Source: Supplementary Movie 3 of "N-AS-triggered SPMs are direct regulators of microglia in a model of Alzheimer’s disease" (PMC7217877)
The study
The authors study N-acetyl sphingosine (N-AS), a lipid, in microglia in the context of Alzheimer's disease. They test whether it affects microglial function, and whether any effect depends on lipid mediators made with the enzyme 5-lipoxygenase (5-LOX).

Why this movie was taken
It is one of six conditions in a live-cell bead assay (with or without amyloid β; untreated, N-AS, or N-AS plus zileuton). Here SV40-immortalized adult human microglia received no amyloid β, but were given the 5-LOX inhibitor zileuton (50 µM, 24 h), then N-AS (2.5 µM, 2 h). FITC beads (green), preopsonized in serum, were added and imaging began immediately on a confocal microscope with a live-cell chamber. The grey image appears to be transmitted light; the cell carries no stated fluorescent marker. Single panel, no printed clock. Images are stated to be 5 min apart for 2 h, but the file has more frames than that implies, so time per video frame is unsure. Scale bar 30 µm.

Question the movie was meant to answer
Under this treatment, does the microglial cell take up beads, and if so how many and when?

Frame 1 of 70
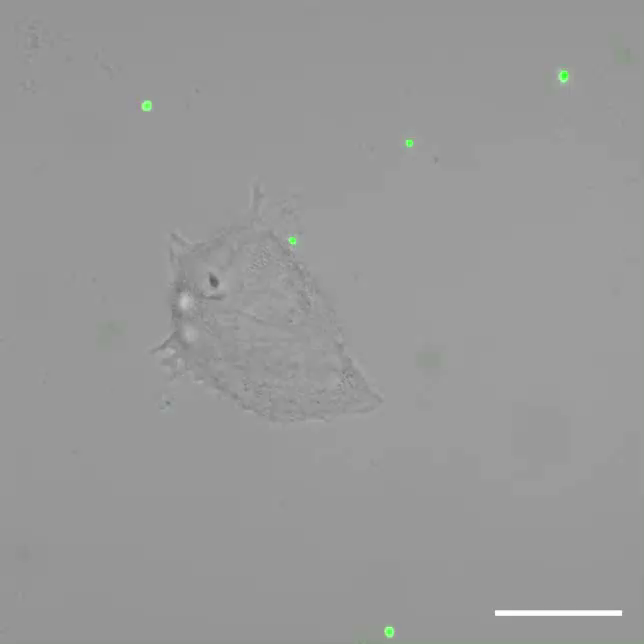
A single human microglial cell, an immune phagocyte, is being offered beads coated with serum proteins. Opsonins such as IgG and complement fragments normally engage Fc and complement receptors; local actin assembly then pushes membrane around the particle, and the sealed phagosome is carried inward. The microglia also has 5-LOX, which turns arachidonic acid into leukotrienes and helps generate pro-resolving mediators. N-AS is being tested as a modulator of this lipid signalling. Because zileuton was given before N-AS, the cell shows what bead handling remains when 5-LOX is blocked; only comparison with the other conditions can assign an effect to either compound.

At the start the microglia is well attached and thinly spread, about 50–60 µm across, with one tapered end and short thin projections on the opposite, blunt side that could be exploratory processes or retraction fibres. Two bright round bodies already sit at the blunt margin, with a dark inclusion just inside them; they carry no FITC and are probably vacuoles seen out of focus, though nothing here labels them. One FITC bead, roughly 2 µm wide, already lies at the cell margin, where receptors could engage it. That is contact at most: it sits at the edge, with no visible cup around it. The other sharp beads lie well away, and faint blurred ones are probably still settling. No bead is clearly inside yet, so the uptake count begins at zero.

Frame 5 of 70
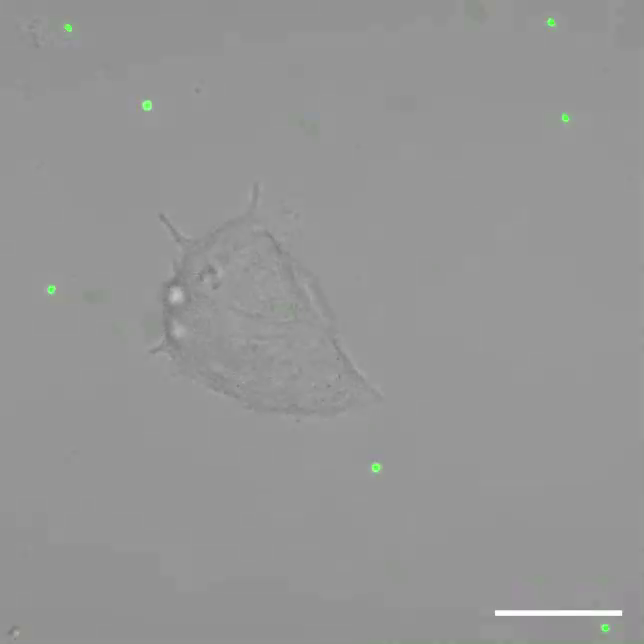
The microglia has not captured a bead yet; contacts at its edge are brief. The bead that lay at its margin is gone from there, and a bead that later appeared beside the tapered tip is also absent by the next distinct image. Neither is seen inside, so Fc or complement receptors probably did not hold them firmly, although a bead that moved out of focus cannot be excluded. Most other beads also change position between images, as expected for particles drifting in medium, so an arrival here need not mean the cell pulled it in.

One candidate remains: a faint, defocused FITC patch has appeared over the cell body and stays there while free beads move. It could be a bead held on the upper surface, but settling or early uptake would look similar. Meanwhile the cell lengthens one thin process on its blunt side, probably by actin-driven exploration, while its body stays anchored. The focal plane has shifted, so the smoother cytoplasm is not evidence of vesicle loss. Confirmed uptake remains zero.

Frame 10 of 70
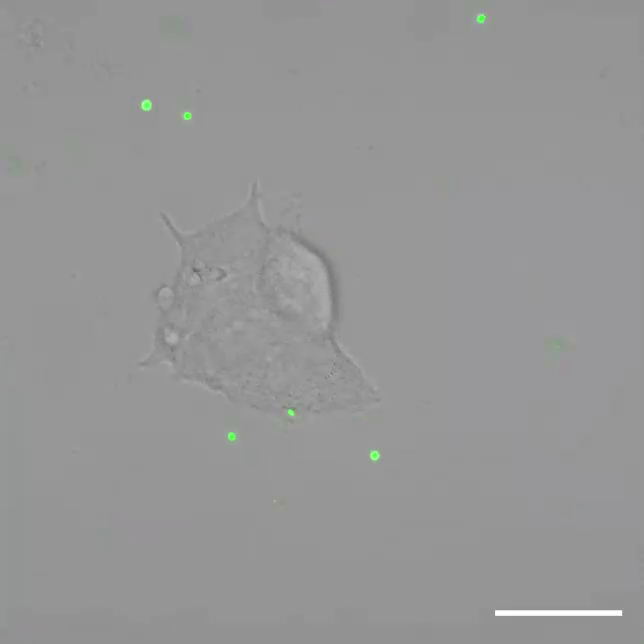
The microglia is reshaping while still holding no bead for certain. One flank swells from a thin edge into a thick, smooth-rimmed dome, roughly 17 by 24 µm, that builds over successive images. It has a granular interior and rises in place from the flat sheet, exactly where an oval, probably nuclear, region was outlined, and no other cell has approached. Actomyosin contraction is therefore probably gathering this cell's own body there. In an SV40-immortalized, proliferating line, early mitotic rounding is one likely reason; a large bleb or broad ruffle is possible, and focus shifts may exaggerate its height. No FITC bead sits at the dome, so this is not a phagocytic cup. The opposite processes remain extended, so the cell has not fully rounded up or detached.

Beads reach the lower margin and the tapered tip, but by the next distinct image both have left those spots. One bead now touches the lower edge, though it cannot be matched to either. The FITC patch I called a candidate over the cell body has vanished, which favours a passing, out-of-focus bead over capture. Confirmed uptake stays at zero.

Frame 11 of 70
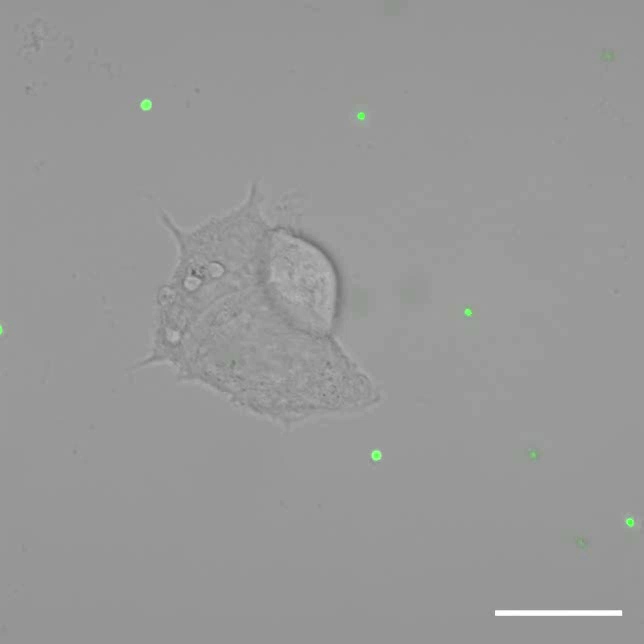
The microglia still has not secured a bead: the one touching its lower margin is gone, leaving only a small pointed projection there. That projection could be a filopodium or retraction fibre, and nothing shows it wrapped the bead. A faint FITC patch now overlies the cell about 18 µm from that contact, but it cannot be traced to the lost bead and, like the earlier patch, may be a defocused bead passing above. Two beads outside the cell barely move, so they are probably stuck to the dish, and the cell has not extended toward the nearer one. Confirmed uptake remains zero.

The dome persists, and its boundary is now crisp on the inner side too. Because it rose in place over the nuclear region, local rounding of this cell's own body, perhaps for mitosis, explains it best; a second cell hidden over the sheet is not excluded, but none was seen arriving. The two vacuoles at the opposite margin persist from the start. Just inside them, beside a dark granular compartment, two more clear, round vacuoles about 3–4 µm wide are now distinct, where only one was clear before. None carries FITC, so they are not bead phagosomes; they may be macropinosomes or swollen endosomes, although sharper focus contributes.

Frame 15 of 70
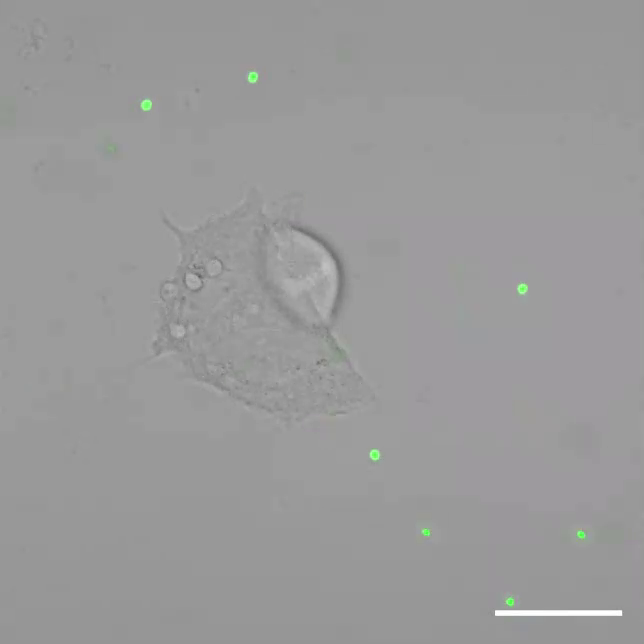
The microglia still takes in no bead that can be confirmed, although particles keep passing within reach. Faint FITC patches appear beyond the dome and at the lower margin, then both are gone by the current image, as expected for beads drifting above the focal plane. The patch over the cell body has faded too, which weakens it as a capture candidate. A new faint patch lies along the flank between dome and tapered tip; it has no sharp bead core or visible cup, so it is only a possible contact.

The vacuoles, two at the margin opposite the dome and two just inside beside the granular compartment, keep their number and arrangement and carry no FITC. Their persistence suggests stable swollen endosomes or long-lived macropinosomes rather than a burst of fluid uptake. The dome persists with a more lens-like outline, so a transient bleb is less likely. A rounding cell body, possibly entering mitosis, is the leading explanation, with an overlapping second cell a weaker alternative. The thin processes look fainter, which could be slight retraction or defocus.

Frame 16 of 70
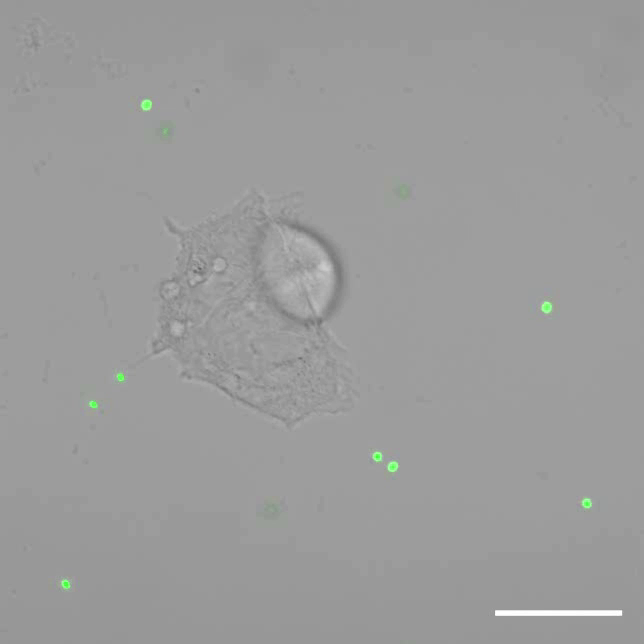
The microglia pulls back its tapered end rather than extending it toward beads. The tip shortens by roughly 5 µm and becomes a blunt, ragged edge with fine striations behind it, probably because adhesions release there and actomyosin draws the membrane in; folding or ruffling could add to the striations. The two beads beyond this end now lie farther from the cell.

The FITC patch along the neighbouring flank is gone, so it was probably a passing bead. On the opposite side, a new sharp bead lies about 3 µm beyond the tip of a thin process. That process was already faintly present, so the bead may simply have drifted there, and no contact or pulling is visible. Confirmed uptake remains zero.

The dome is rounder, and a fine line crosses it, roughly continuous with the flat cell's margin. The body has therefore swollen out past its own attached edge, as a cell rounding for mitosis does when its margins stay stuck down; a second cell lying over that edge, or a fold, could look similar. The vacuoles largely persist, still without FITC.

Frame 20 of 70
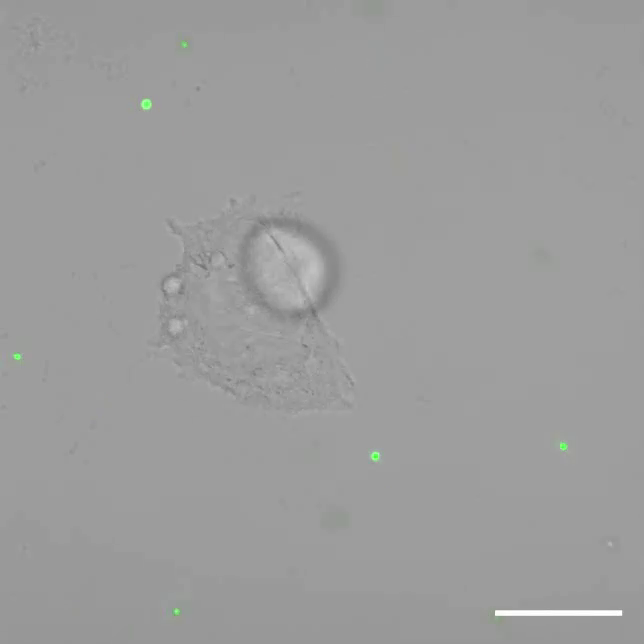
The microglia keeps reshaping its edge and internal vacuoles without capturing a bead. Its pointed lower projection first becomes a small ruffle-like fold, then flattens into a smoother margin roughly 3 µm further in, probably through local actin turnover and adhesion release. The thin process on the opposite side also shortens or fades. The bead beyond its tip vanishes with no FITC appearing inside, so it probably drifted off. Another bead passes about 13 µm from the flank and disappears, while two isolated beads barely move, as if stuck to the dish. Confirmed uptake remains zero.

Inside, a clear vacuole briefly becomes a curved, tube-like form beside a granular one, then looks rounded again. This suggests endosome remodelling, possibly tubulation or fusion, though focus contributes. The two peripheral vacuoles persist.

The dome is now nearly circular, about 22 µm across, the shape expected of a mitotic cell under high cortical tension. The line crossing it continues straight into the flat cell's flank, so the rounded body overhangs an edge that is still attached. A rounded second cell lying over that margin remains possible but unsupported.

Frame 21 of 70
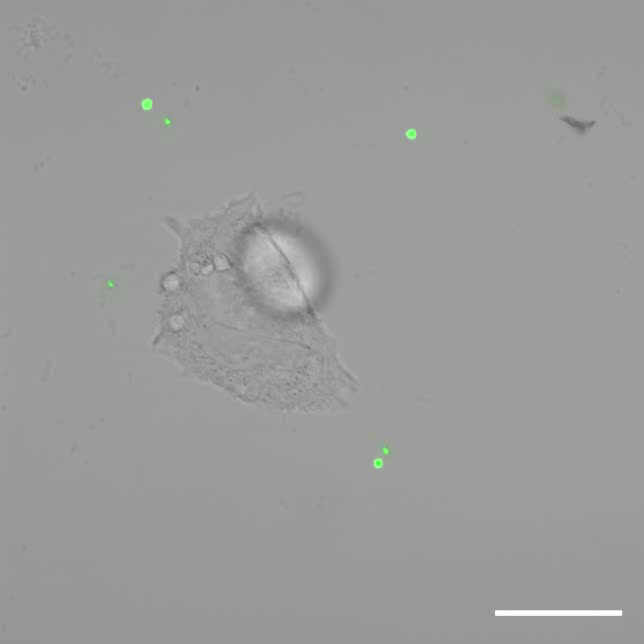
The microglia remodels its edge and still captures nothing: no FITC lies on or inside it. Near the dome, its upper margin changes from a ragged fringe into a thin sheet with a pointed corner, probably a small actin-driven protrusion or ruffle, though sharper focus may contribute. No bead is there, so this looks like exploration rather than a phagocytic cup. The nearest bead is about 12 µm from the vacuolated edge, and the two beyond the tapered end touch each other, not the cell.

The disordered structures beside the dome now resolve into a granular compartment and two clear vacuoles, one drawn to a point. Clustered endosomes pressing together, remodelling or fusing could look like this, though sharper focus also helps reveal them. A thin line about 26 µm long across the body is clearer, perhaps a stress fibre or membrane fold under tension. The dome and its crossing line persist, as expected if the cell is holding a rounded mitotic shape above margins that stay attached.

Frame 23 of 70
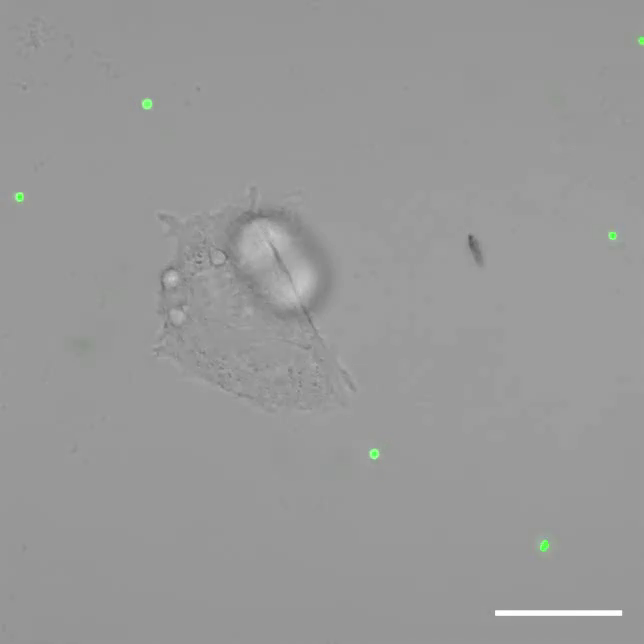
The rounded dome elongates in a single step, possibly because the cell is dividing. Its nearly circular profile becomes an oval, stretched along the line crossing it, and its centre now shows two bright lobes. A rounded mitotic cell lengthens this way in anaphase as the spindle separates the chromosomes and the cortex prepares to furrow, and SV40-immortalized cells do proliferate. No chromosomes or definite cleavage furrow are visible, however, and a shape or focus change in a thick, lens-like body could also split the light.

The flat sheet stays spread. Its upper ruffle gives way to one thin projection, and one vacuole beside the dome is no longer distinct, while the two peripheral ones persist without FITC. The nearest bead has left the vacuolated edge, and only a defocused patch lies outside the cell. Confirmed uptake remains zero.

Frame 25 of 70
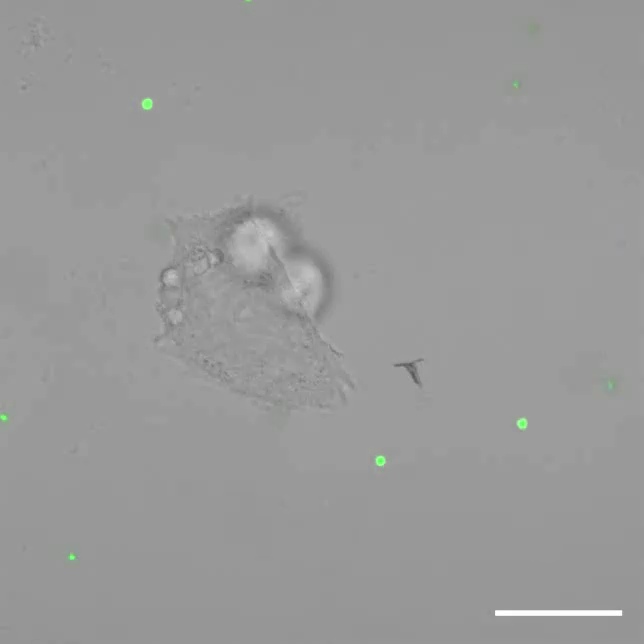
The rounded body is now dividing in two. The oval has pinched at its middle into two lobes, each about 10–15 µm across, with a deep notch on the outer side and an indentation facing the flat sheet. This is how a cleavage furrow looks as an actomyosin ring constricts between separating chromosome sets, although neither ring nor chromosomes are labelled. The split follows last note's elongation along the same axis, so a furrowing mitotic cell now explains the dome much better than a bleb, ruffle or simple thickening.

The flat sheet stays spread beneath. Since the dome rose from this sheet in place, a cell that kept its margins attached through mitosis is the simpler reading; a second cell under the dividing one is not excluded. The vacuoles beside the dome are distinct again, so their earlier loss was probably focus.

Only defocused FITC patches lie near the margins, and confirmed uptake remains zero. Division could compete with bead capture independently of zileuton or N-AS, but it need not abolish it: in J774 macrophages, phagocytosis was seen to continue during attempted mitosis (PMC3430961).

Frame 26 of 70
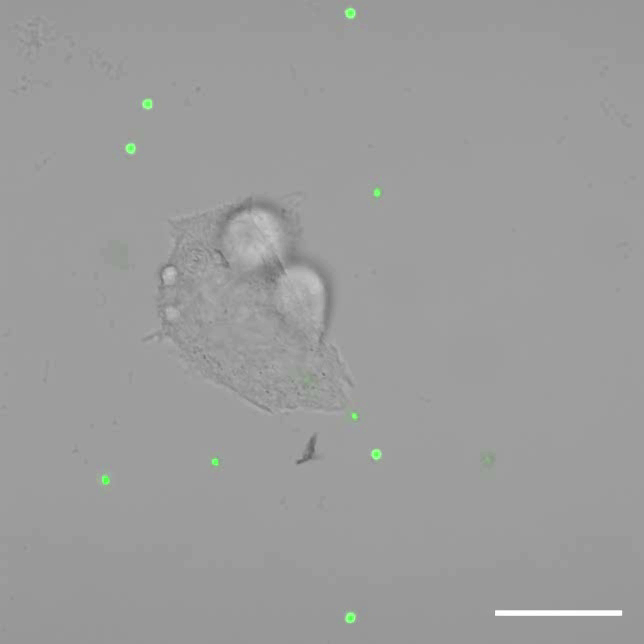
The cleavage furrow advances: the two lobes, probably daughters, are now distinct, smooth-edged bodies, with the furrow between them deeper on both sides. One stays nearly round, about 14 µm across, while the other has become a teardrop whose narrow end tapers onto the flat cell's flank. That taper could be early respreading as mitotic cortical tension relaxes, or traction from a retained adhesion. Dark striations fill the cleft. They could include an intercellular bridge, but the flat cell's edge or folds pulled together there would look similar, so final separation cannot be judged. The flat sheet remains spread, as a footprint kept attached through mitosis would.

A small FITC bead now sits at the corner of the tapered end, within about 2 µm of the membrane, and a defocused patch lies over the nearby cytoplasm. Neither has a visible cup, and earlier arrivals like these soon left, so I count them as possible contacts. The two peripheral vacuoles still carry no FITC. Confirmed uptake remains zero.

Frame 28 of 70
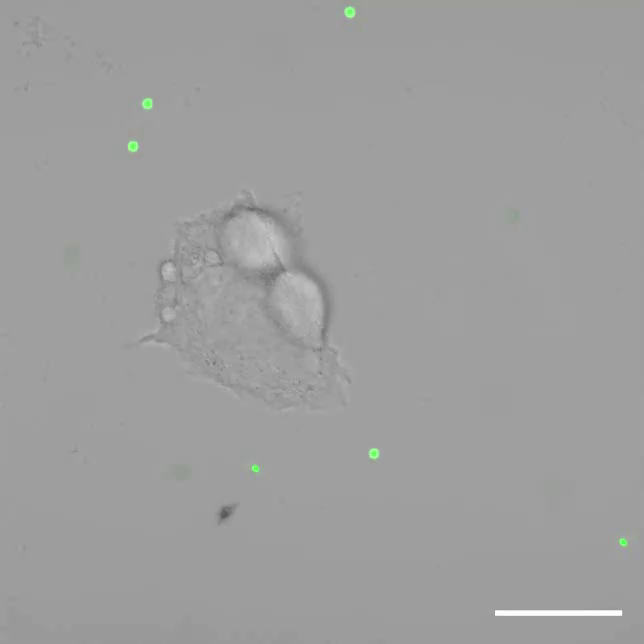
The daughters remain paired after furrowing and begin to lose their round mitotic shape. The lower one becomes lemon-shaped, about 20 by 12 µm, with its tip still drawn toward the flat cell's flank, while the upper one becomes slightly oval. This probably reflects falling cortical tension and renewed adhesion, although neither shows a broad respreading lamella. The lower daughter's inner edge is now clearly outlined over the flat cytoplasm; a steep-sided rounded lobe on its own thin sheet would show this, as would a separate cell underneath. The dark cleft narrows and its striations are fewer, but a remaining intercellular bridge can be neither confirmed nor excluded.

The flat microglia extends the thin process on its blunt side by a few micrometres, probably through actin-driven exploration, though focus may add to this. The bead at the tapered corner and the FITC patch over the cytoplasm are both gone, so neither contact was retained. A faint clear vacuole near the daughter's tip carries no FITC. Confirmed uptake remains zero.

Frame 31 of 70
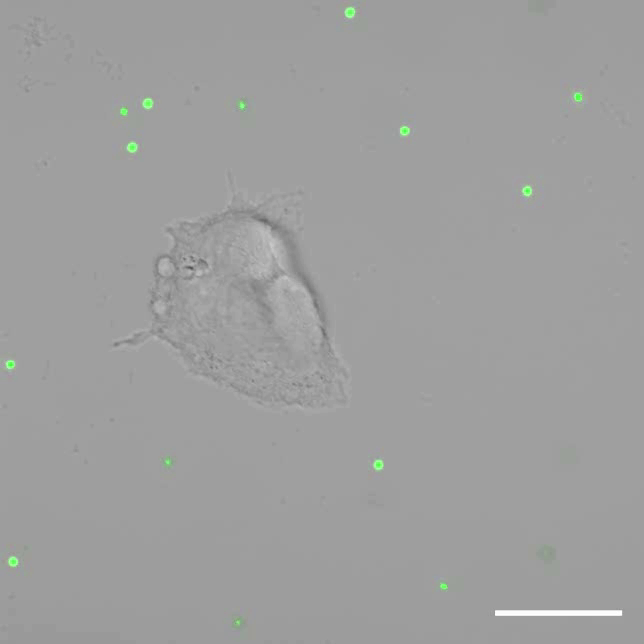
The two daughters are flattening out of mitosis, probably as cortical actomyosin tension falls and adhesions to the dish rebuild. Over successive images both lose their bright domed profile. The lower one stretches along the flank toward the tapered end, and its sharp inner outline dissolves into the granular sheet. A dark oblique boundary still separates them, but an intercellular bridge cannot be seen or excluded.

This blending further supports one cell that kept its margins spread through division, with the daughters now settling back into that footprint. In other adherent cells, retraction fibres left at rounding provide a memory of the interphase shape (PMC7614879). A separate cell underneath should have kept the lobes distinct from the sheet.

Edge exploration increases. The blunt-side process reaches about 10 µm, and a fine filopodium-like spike and thin fringe stand out above the upper daughter, although sharper focus may help reveal them. The compartment beside the vacuoles now shows dark granules, without FITC.

More beads lie in focus, yet all sit well away from the membrane. Confirmed uptake remains zero.

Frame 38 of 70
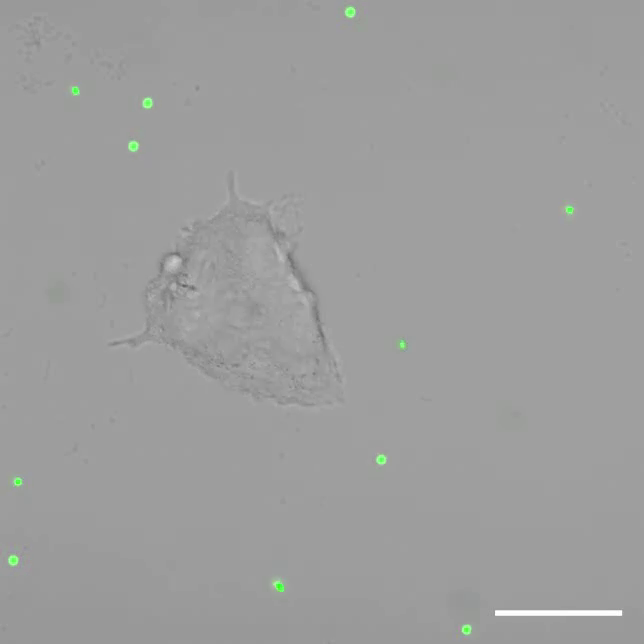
The two lobes finish sinking into the spread cell, probably as the mitotic cortex relaxes and adhesions rebuild. The boundary between them is still present early in the interval, then disappears. By the current image only a narrow thick ridge with two small bright spots remains along the outer flank. No new lamella spreads past the old outline, which further favours division within one retained footprint over a second cell on top. Whether cytokinesis completed is open: two flat daughters with an invisible border would look like this, but so would a regressed furrow leaving one binucleate cell. In undisturbed J774 macrophages only about 1% of mitoses failed to separate (PMC3430961), so regression would be unusual, but nuclear and membrane markers would be needed to decide.

Of the two peripheral vacuoles, one stays bright and FITC-free while the other loses its clear outline, through shrinkage, fusion or defocus. The upper spike thickens into a stable process.

One bead lies over the sheet about 2 µm inside the lower margin, but it is dimmer than beads in focus, has no cup and is gone by the next image, so it was probably touching the upper surface rather than inside. Another reaches the tip of the upper process and is not retained. Flattening has not yet brought capture, and confirmed uptake remains zero.

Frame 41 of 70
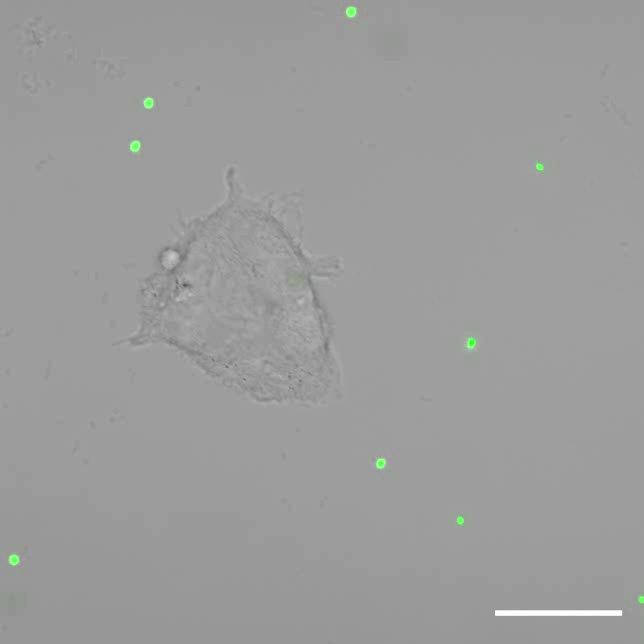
The outer flank, where the two lobes had sat, is now respreading. The thick ridge thins first, then the membrane pushes out a striated, finger-like sheet about 8 µm long and 5 µm wide, probably through renewed actin assembly as post-mitotic rounding ends. This updates my last note, which found no new protrusion past the old outline; it fits daughters rebuilding their edges, but does not show whether cytokinesis completed. A lens-shaped granular area just inside the lower flank could be a nucleus or a flattened daughter, though no dividing border is clear.

Protrusion is uneven around the cell: fine spikes multiply along the upper margin while the blunt-side process thins and shortens. The large vacuole now bulges at the edge, still without FITC.

A bead touches the lower margin briefly and is lost. A faint FITC patch then appears just inside the base of the new protrusion. It is a candidate contact, but without a sharp bead or cup it may lie above the cell. Confirmed uptake remains zero.

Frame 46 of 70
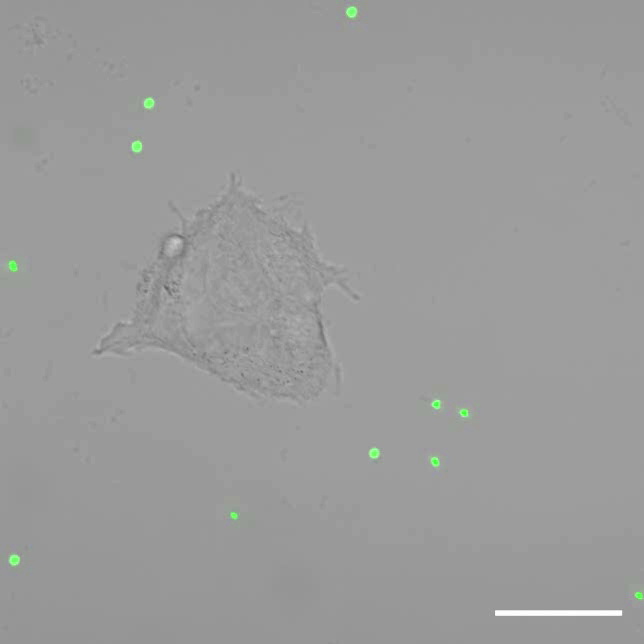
The microglia shifts its protrusive activity to the lower corner of its vacuolated edge. A thin process there broadens, mostly in the last step, into a triangular sheet reaching roughly 14 µm from the body, probably by branched actin assembly with new adhesions. On the opposite flank, the finger-like sheet first narrows, then sends out a thin process, so its respreading is exploratory rather than a steady advance.

A small sharp bead sits at the base of the corner process before it widens, then is gone, with no FITC left inside. The sheet spreads only after the bead is lost, so it is not a cup around it; a delayed response to the contact is possible, but spontaneous exploration fits as well. The FITC patch by the flank protrusion also disappears, which weakens it as a candidate, and another over the lower margin is fleeting. The microglia is motile and reachable by beads, yet still holds none. The large vacuole persists without FITC, and confirmed uptake remains zero.

